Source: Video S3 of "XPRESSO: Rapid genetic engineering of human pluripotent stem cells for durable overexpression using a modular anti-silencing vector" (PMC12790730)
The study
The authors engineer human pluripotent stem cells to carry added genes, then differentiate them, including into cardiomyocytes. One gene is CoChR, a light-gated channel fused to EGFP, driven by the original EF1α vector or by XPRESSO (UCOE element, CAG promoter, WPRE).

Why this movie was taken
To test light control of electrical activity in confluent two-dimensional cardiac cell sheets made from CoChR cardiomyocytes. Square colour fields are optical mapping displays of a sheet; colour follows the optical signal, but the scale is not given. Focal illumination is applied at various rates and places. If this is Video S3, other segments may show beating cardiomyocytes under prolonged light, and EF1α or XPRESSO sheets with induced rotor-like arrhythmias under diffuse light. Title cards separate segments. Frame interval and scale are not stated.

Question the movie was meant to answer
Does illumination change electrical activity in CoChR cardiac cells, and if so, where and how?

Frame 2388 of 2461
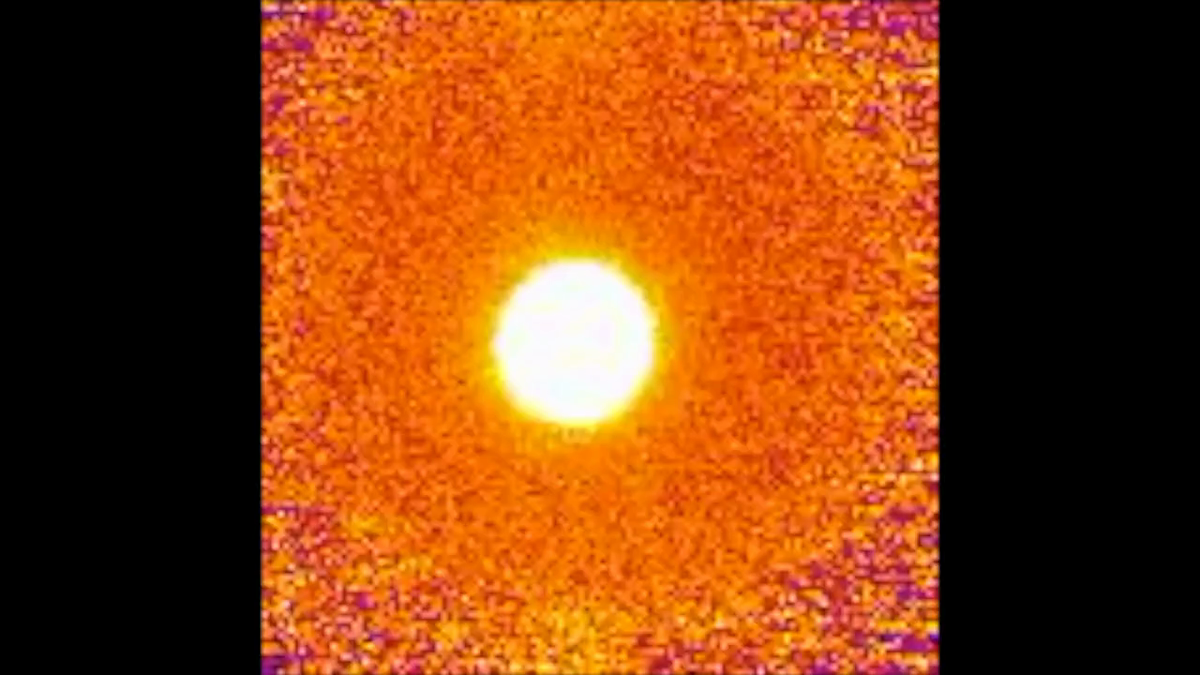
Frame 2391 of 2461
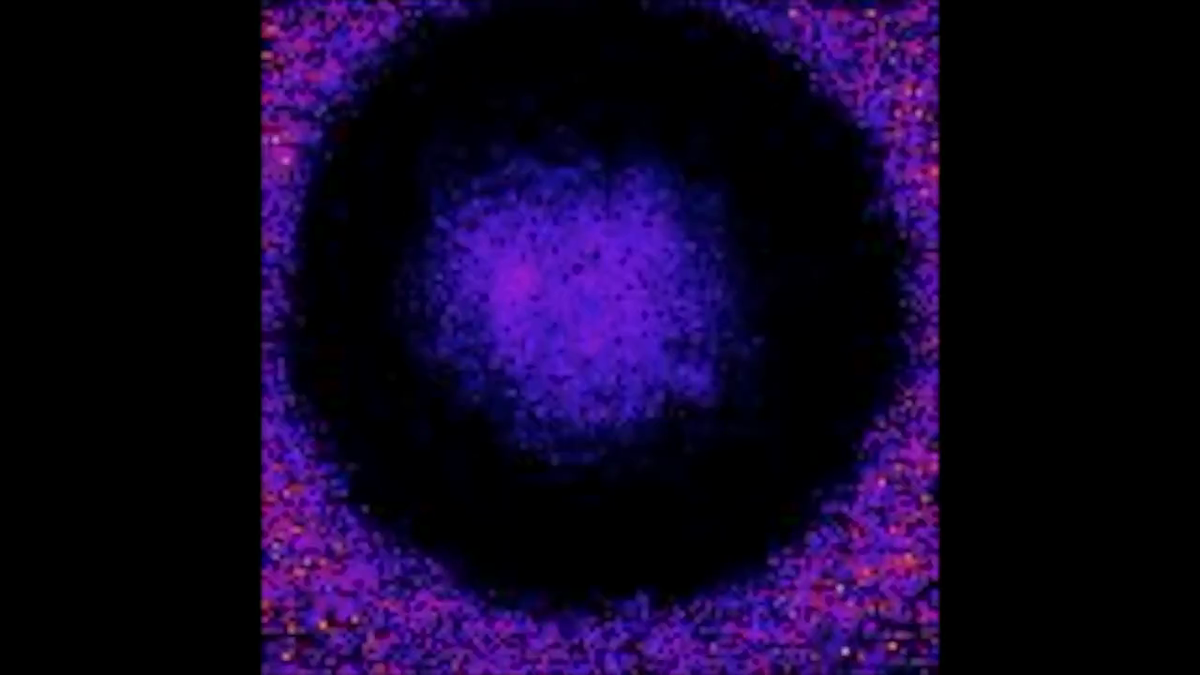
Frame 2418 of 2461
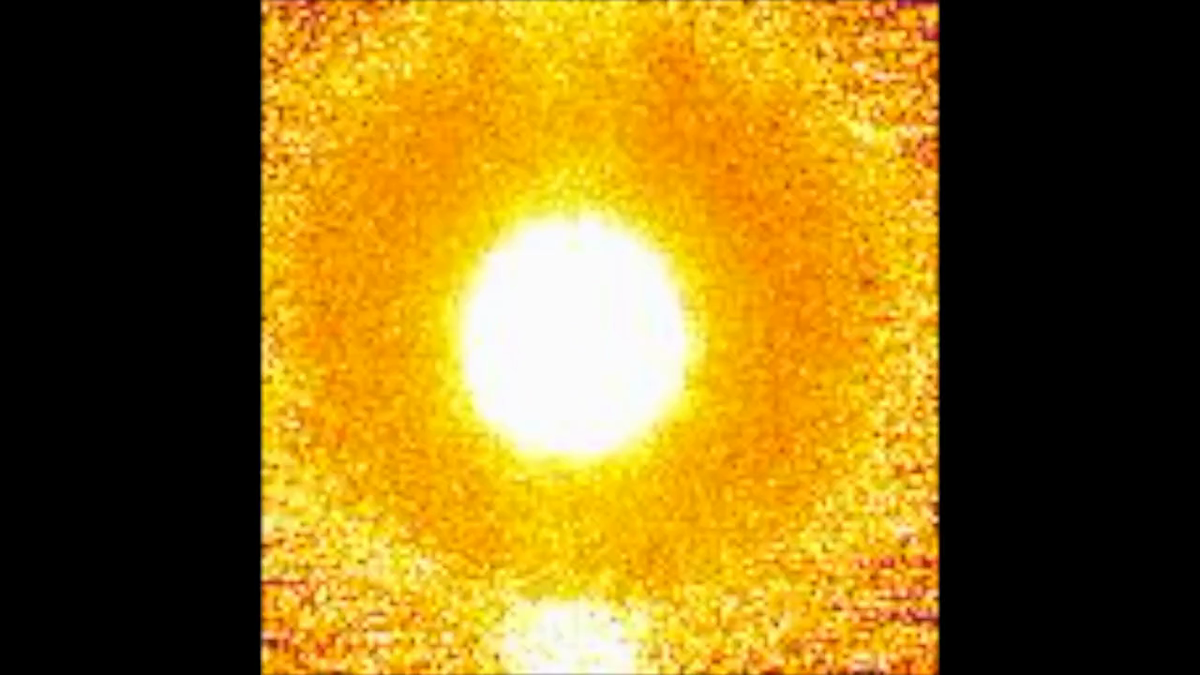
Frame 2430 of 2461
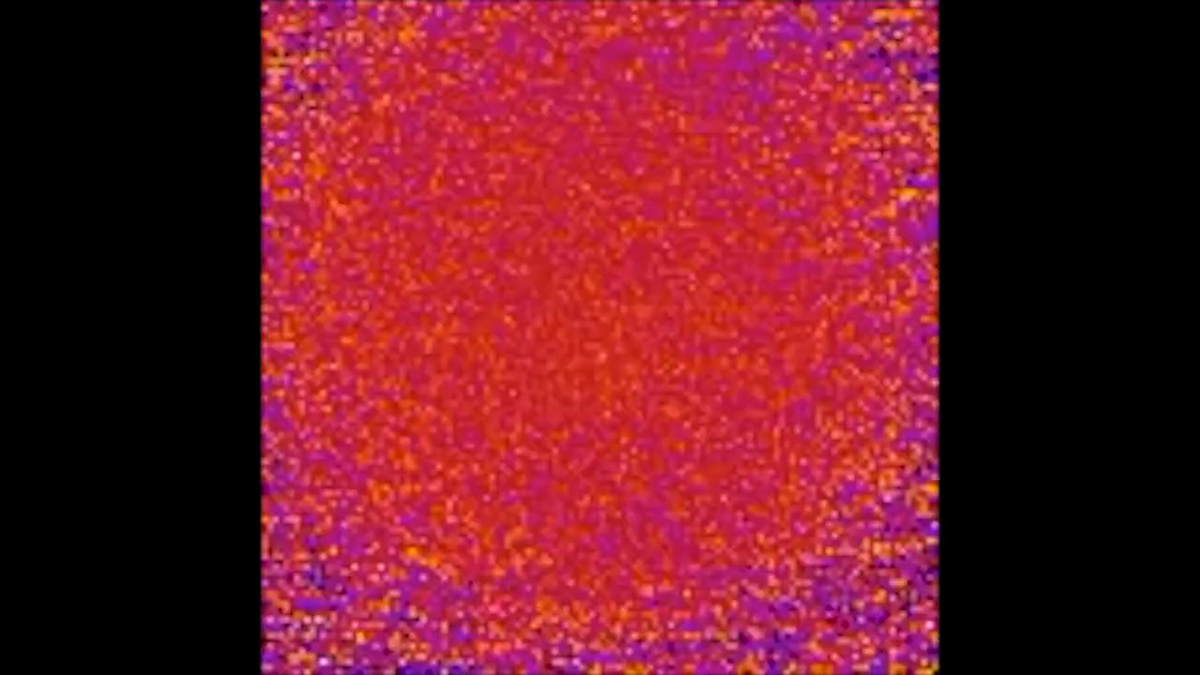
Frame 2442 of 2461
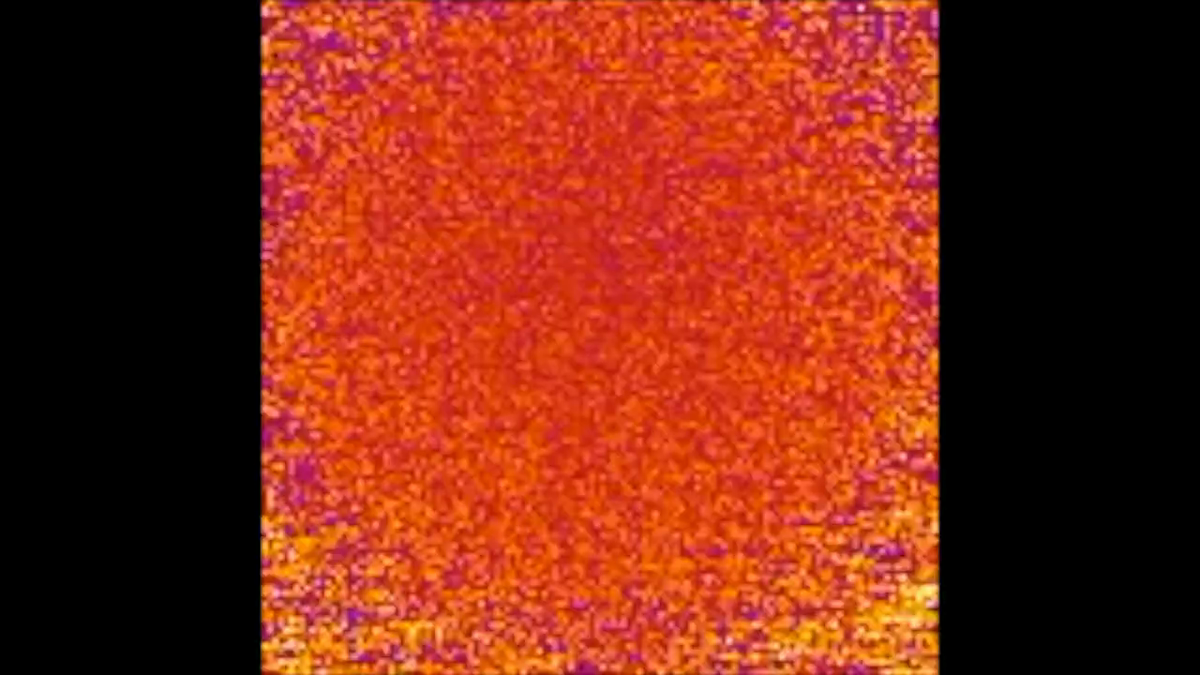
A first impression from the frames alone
Dye-signal amplitude and early repolarisation map to different places, so the early central recovery may be partly real. Seen: just after the third central flash (2391) the least-lowered tissue is a small spot left of centre. A few frames later (2396, and again at 2365 and 2428 in neighbouring beats) the most recovered tissue is a broader patch to its right. If early recovery were only small signal size, the same spot should lead at both stages. The patch is also centred above and to the right of the lit disc, and it nearly coincides with the early-recovering patch under right pacing (1829, 1892). Inference: cells there may have shorter action potentials whatever the wave direction, perhaps from more repolarising potassium current or less calcium current. This goes beyond the notes, which attribute much of the pattern to signal size.

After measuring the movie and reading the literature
Heart-cell sheet recovers first in one patch
In one light-paced sheet of human heart cells, a patch near the middle recovered before matched nearby tissue in 10 of 10 beats started from the centre or the right, and its smaller dye signal does not fully explain this, although whether the electrical beat itself is shorter there could not be measured.

Action potential duration, the quantity this finding turns on, could not be measured: only one frame in five is available, about 167 ms apart, and the dish was not rotated. What can be tested is whether the early-recovering patch is only a place of small signal.

The first reader saw two places in a centrally paced heart-cell sheet: a small spot left of centre where the dye signal drops least, and a broader patch to its right that recovers first. Both are there, separate in 5 of 5 beats, about 24 units apart in a sheet about 150 wide.

Signal size does not explain it fully. Scaled to its own drop, the patch is more recovered than the spot in 5 of 5 beats. Among pixels with the same drop, the upper right is more recovered than the left in 15 of 15 comparisons.

Central pacing cannot separate a short action potential from early activation. Right pacing can in part, and there nothing clips to black. The patch stays in place, is the most recovered of five equal-distance sectors in 5 of 5 beats, and leads the right rim beside the stimulus in 5 of 5. Unlit tissue above and below also recovers late, so the flash is not the reason. Left pacing does not help: the patch led the spot in only 4 of 6 beats and was mostly clipped in 5 of 6.

The best reading is a fixed region of shorter optical action potential in this one sheet, about 55% likely. Several measurements weigh against certainty. Recovery still correlates with signal size (r=0.61) and noise (r=0.64). The gap between spot and patch shrinks over successive beats. The patch is near the optical centre, and another sheet also has low central signal. A rotor sheet showed no short-duration patch at that position, though that test is weak. The suggested potassium or calcium current difference is untested; density, thickness or mixed cell types would serve equally.

The paper plots the pattern without comment: Figure 3E shows spot and patch, and Figure 3F maps activation only. The passages read do not discuss recovery within a sheet; the supplementary methods were unavailable.

Zhu and colleagues already mapped short- and long-duration regions within paced human stem-cell clusters (PMC4700458). What remains new is one sheet in which the patch keeps its place under two optical pacing sites. Raw traces with per-pixel APD80, and the dish rotated under the camera, would settle it.

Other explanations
1. Signal size or colour-scale effect only (20%). For: smaller central drops; r=0.61; approximate colour inversion. Against: drop-matched pixels differ in 15 of 15 (central) and 5 of 5 (right) comparisons, and the smallest-signal spot is not the fastest.

2. Recovery merely follows activation order (8%). For: the centre activates first under central pacing (Fig 3F); activation was not measured per pixel, and distance stands in for it. Against: under right pacing the patch leads the right rim beside the stimulus in 5 of 5 beats and equal-distance tissue in 5 of 5.

3. Flash effect, with CoChR current prolonging the potential under the disc (5%). For: longer pulses modulate duration in this line. Against: unlit tissue above and below recovers late too, and equal-distance sectors around the central flash differ.

4. Optics or motion: glare, background or contraction artefact near the optical centre (12%). For: patch near the illumination centre; the passages read do not state a contraction blocker; central signal is also low in another sheet. Against: constant background cancels in the ratio, and the pattern is not radial about the illumination centre. Not excluded.

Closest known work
Nearest: PMC4700458 (Zhu 2016; opened, passages read). Same: optical mapping of paced human stem-cell-derived heart tissue shows distinct short- and long-duration regions at about mm scale, not explained by activation order or edges. Differs: 32 embryonic-cell clusters with full waveforms. Left as new: only that, in one CoChR cell sheet, an early-recovering patch keeps its place under two optical pacing sites.

PMC8262308 (2021 paper with the circular hiPSC cell-sheet model and CoChR-HEK co-culture; opened, passages read). Same: circular sheets, CoChR, voltage-dye mapping; light changes duration. Differs: heterogeneity imposed by light or disease line; no native central patch in the passages read. It used Di-4-ANBDQBS and blebbistatin, which may not apply here.

PMC7979785 (not opened; search text only): atrial cell sheets seeded as dense droplets, relevant to a density gradient.

PMC9800870 (not opened): single-cell variability in action potentials.

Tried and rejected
Failed to remove the patch: scaling by own drop, drop-matched pixels, equal-distance sectors, additive offsets of ±6 levels.

Went against the reading: left pacing, 4 of 6 beats, patch clipped in 5 of 6, so the earlier claim of agreement under left pacing is withdrawn. Ratio correlates with drop size (0.61) and noise (0.64). Spot-patch gap shrinks over successive central beats. In the EF1α rotor sheet, time below half was 0.34 at the patch position and 0.20-0.31 elsewhere, so no short-duration patch there; weak, because a few spiral phases dominate.

Camera-fixed spot: the EF1α rotor sheet shows no dip at the spot (80, v 72 at the patch and 54 at the rotor core), which argues against a fixed camera defect, though sheet and display differ. The electrically paced XPRESSO sheet has shallower fronts mid-field (about 41-75 v about 3-38 toward the sides), so lower central signal is probably partly optical. Per-pixel APD could not be computed at one frame in five.

